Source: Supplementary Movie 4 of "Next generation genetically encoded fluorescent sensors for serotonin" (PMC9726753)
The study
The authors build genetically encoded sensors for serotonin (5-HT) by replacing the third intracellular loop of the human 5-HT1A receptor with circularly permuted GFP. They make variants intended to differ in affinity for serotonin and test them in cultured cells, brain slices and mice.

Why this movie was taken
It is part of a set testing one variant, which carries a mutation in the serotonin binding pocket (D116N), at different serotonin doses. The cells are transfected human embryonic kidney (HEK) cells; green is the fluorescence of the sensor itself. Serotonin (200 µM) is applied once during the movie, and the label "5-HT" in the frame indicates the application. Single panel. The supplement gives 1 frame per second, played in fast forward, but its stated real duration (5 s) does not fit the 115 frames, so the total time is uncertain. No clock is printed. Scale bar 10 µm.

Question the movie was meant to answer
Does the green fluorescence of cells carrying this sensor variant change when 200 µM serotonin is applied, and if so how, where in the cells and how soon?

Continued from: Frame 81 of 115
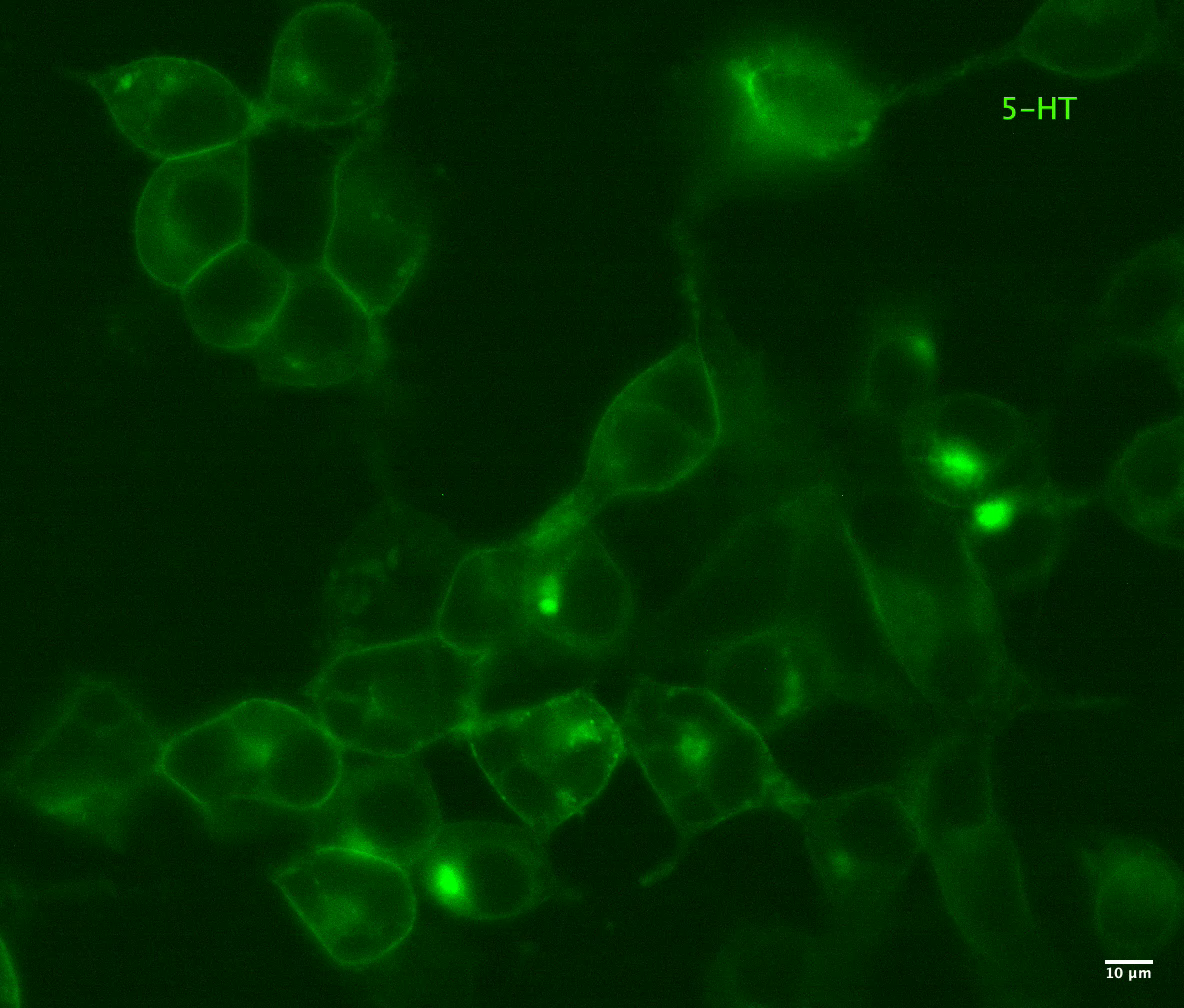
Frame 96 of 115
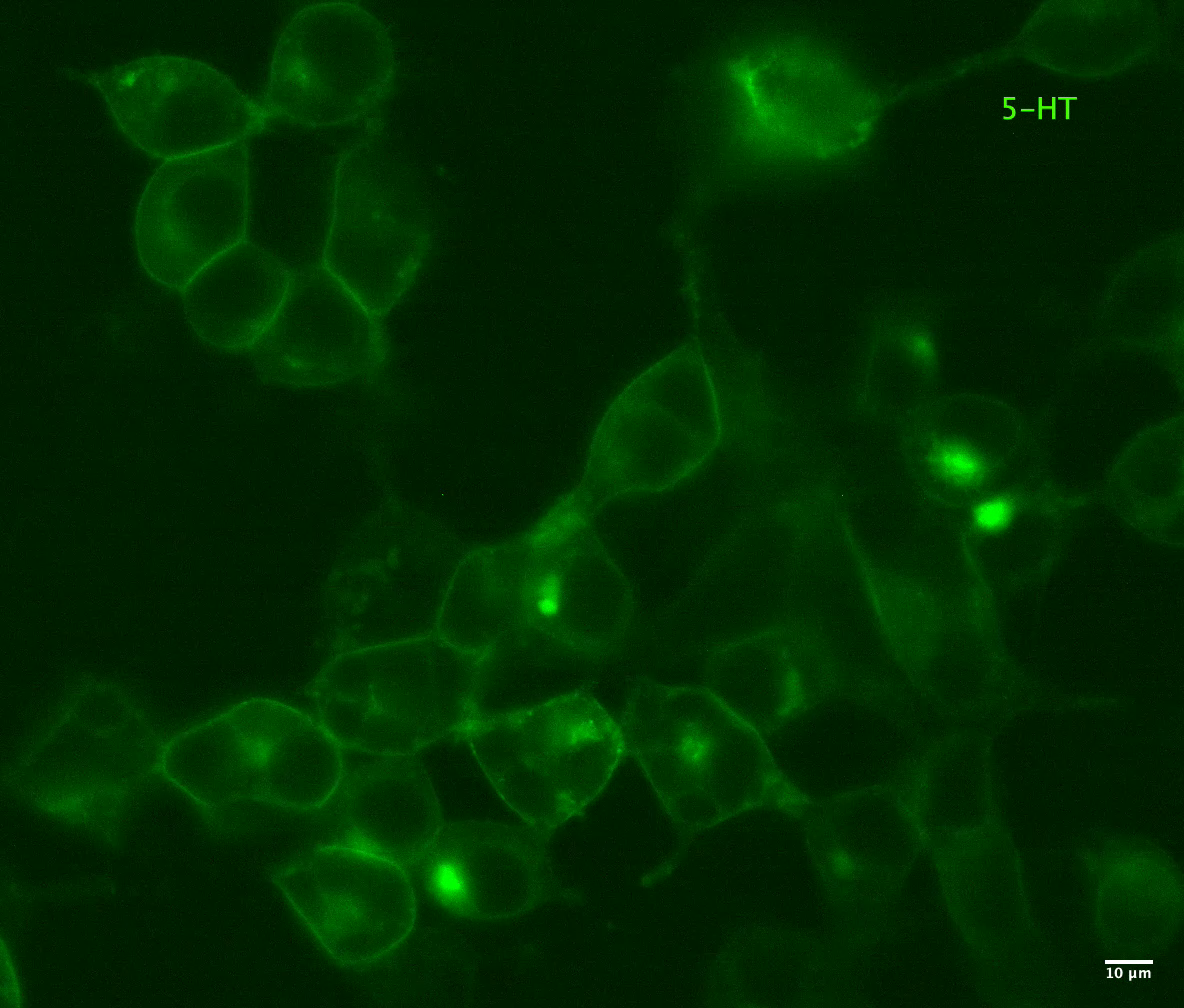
The sensor stays at its serotonin-bound plateau: surface fluorescence does not recover in the ring or the central chain. It slips by about 3% of its own level over these 15 frames, the same proportional drift as before serotonin, so slow bleaching explains it without any change in occupancy. Serotonin is therefore probably still present, with D116N receptors rebinding it as fast as they release it. The perinuclear pools stay bright and in place, with at most a slight loss in some, so there is still no sign that ligand has reached internal sensor.

The puncta in one cell of the central chain persist along its outline without streaming inward or increasing in number, although a faint spot appears just inside the outline at one place. That favours membrane folds or stable receptor clusters over active endocytosis, although slow internalisation could escape such a short view. Without washout, the movie has not yet tested whether the dimming reverses.

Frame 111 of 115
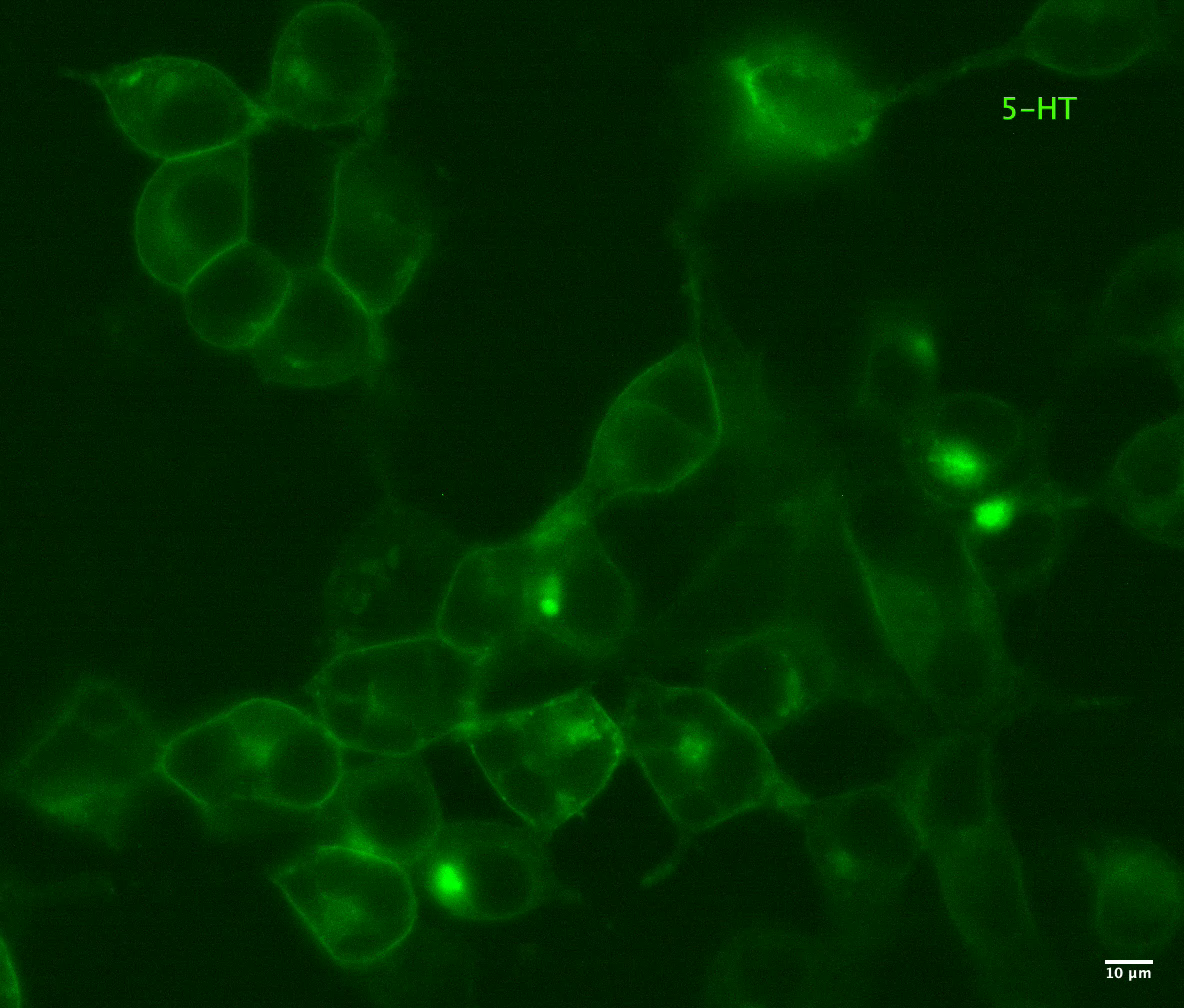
The surface sensor stays at its dim, serotonin-bound plateau, at about 40% of its pre-label level, with no recovery and only the slow proportional drift seen since the start. D116N receptors therefore probably remain in binding equilibrium with serotonin still in the bath. The perinuclear masses keep their place and most of their brightness; some fade by a few percent, which fits the same slow bleaching.

The puncta on the central-chain cell remain as distinct as before and keep their places along its outline. They neither gather inside the cell nor disappear, so they give no good evidence for endocytosis.

Taken together, 200 µM serotonin dims the D116N sensor at the surface of many cells, starting two to three frames after the label and about 90% complete within 21 frames of it, while internal pools are largely spared. D116N thus does not abolish the response at this dose. Its affinity needs other doses, and reversibility needs a washout.

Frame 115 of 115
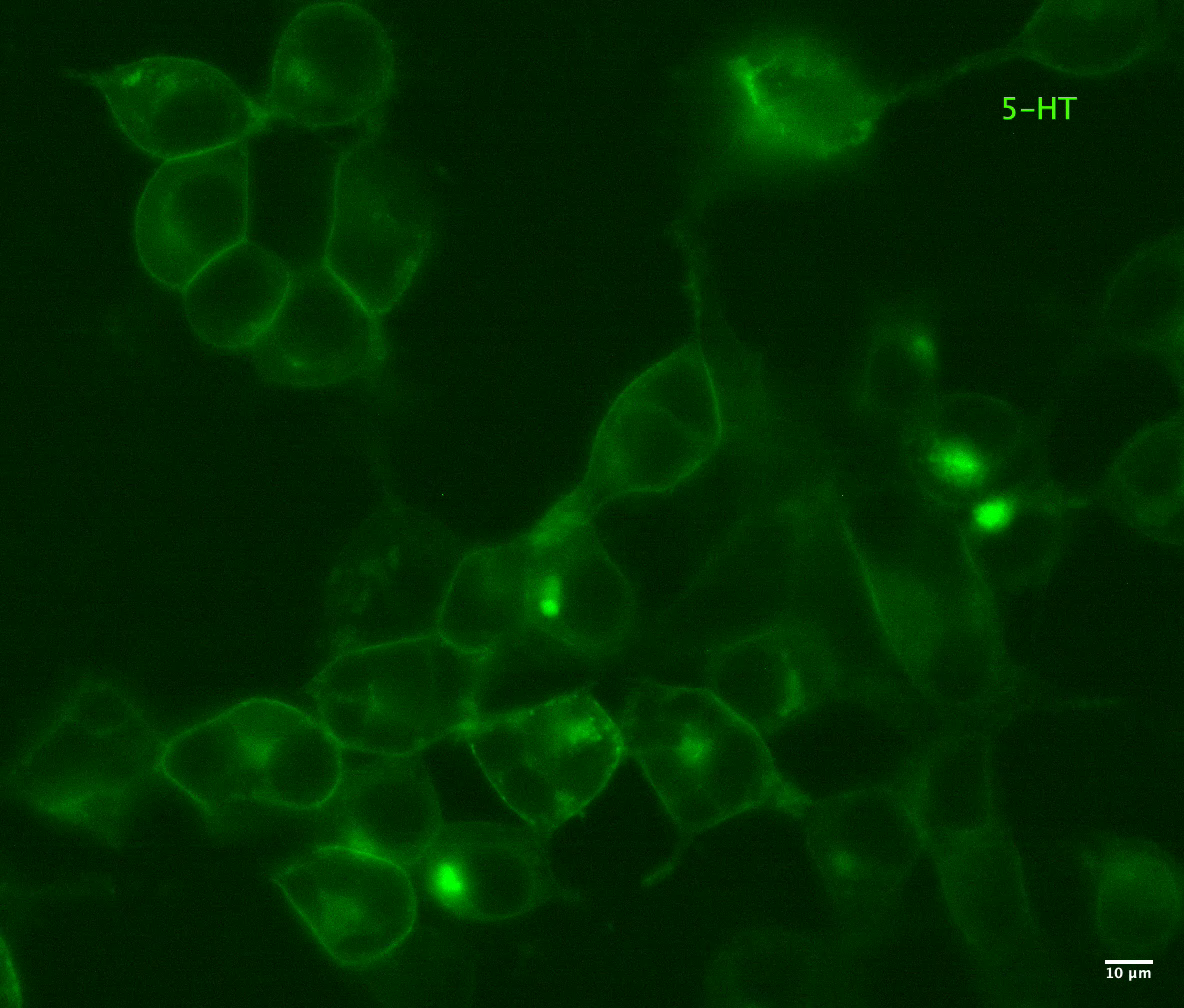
The sensor ends the movie still on its dim, serotonin-bound plateau. Over these last four frames neither the membrane outlines nor the perinuclear masses change beyond flicker, so occupancy of the D116N receptors is probably still steady. The puncta on the central-chain cell stay in place, so the final frames add no sign of endocytosis.

The spared internal pools also bear on one alternative. Circularly permuted GFP is often pH-sensitive, and it sits on the cytosolic side of the receptor both at the surface and in Golgi membranes. A fall in cytosolic pH should therefore dim both pools, whereas mainly the surface dimmed. An unsaturated perinuclear pool has lost only about a tenth since before serotonin, gradually, so saturation does not create the contrast. Serotonin binding from outside remains the better explanation, although this movie alone has no vehicle control to exclude an effect of the application itself.

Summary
The HEK cells carry a serotonin sensor made from the 5-HT1A receptor and circularly permuted GFP. The binding pocket faces outside the cell, so bath serotonin should reach sensor in the plasma membrane first. At rest (frames 1 to 39) the sensor fluoresced along cell outlines and contacts and in compact perinuclear masses, probably Golgi or trafficking pools, with only a slow drift of about 0.2% per frame. The serotonin label appeared at frame 40. Surface sensor began to dim at frames 42 to 43, was about 15% down by frame 46 and 37% down by frame 51, and had completed about 90% of its loss by frame 61. It then stayed at 40 to 45% of its pre-label level to frame 115, still drifting at about the baseline rate. The masses largely kept their brightness.

Binding probably shifts the receptor helices and makes the chromophore less fluorescent. The plateau fits steady occupancy with serotonin still present. At 1 frame per second the lag would be 2 to 3 s and the response 90% complete about 21 s after the label. If the stated 5 s is right, these become about 0.1 s and 0.9 s. The companion 1600 µM movie has nearly the same frame count (114) and is listed as 5 s in real time at 91 frames per second, so the shorter scale is probably the true one.

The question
Yes: the D116N sensor becomes dimmer after 200 µM serotonin. The loss is mainly at the plasma membrane, in cells across the whole field together, while the perinuclear masses are largely spared. Frames 1 and 31 show the bright baseline; frames 46 and 51 show the dimming under way, and frames 66, 96 and 115 show the plateau.

The movie answers the direction and place of the change clearly, and its timing only in frames. The steep, surface-selective loss argues against bleaching. The companion movies help with the cause: the same variant given 1 µM shows only slow drift and no step at the label, so application alone does not dim it, while 1600 µM dims it somewhat further and sooner. That fits a weakened but surviving binding site, although different cells were compared, the 1600 µM baseline was already drifting down, and there is no vehicle control. This movie has no washout; the parent sDarken recovers largely between repeated applications in its own movie, but reversibility of this variant is untested here.

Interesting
First, nuclear borders and internal structures stand out more in several cells after serotonin (frame 66 against 31). Dimming of the membrane above and below the nucleus probably unmasks shielded sensor in the ER and Golgi. I am fairly confident; organelle markers, confocal sections and a membrane-permeant ligand would test it.

Second, dim outlines persist to frame 115, and the residue differs between cells: about 52% of the pre-label level in part of the central chain against 36% in the ring. Bound sensor may retain fluorescence, some receptors may stay empty, or out-of-focus light from bright internal pools may raise the chain values. I am sure of the residue but not its cause. Higher doses in the same cells, with each cell's loss normalised to its own surface baseline, would help.

Third, puncta along one central-chain cell become distinct as the membrane dims (from about frames 51 to 63) and mostly stay in place to frame 115. They are probably folds or receptor clusters unmasked by the fading outline, but could be stalled endocytic sites; focus drift may contribute. If the movie lasts only 5 s, there is little time for internalisation. My confidence is low; TIRF imaging with a clathrin marker and a vehicle control would decide.

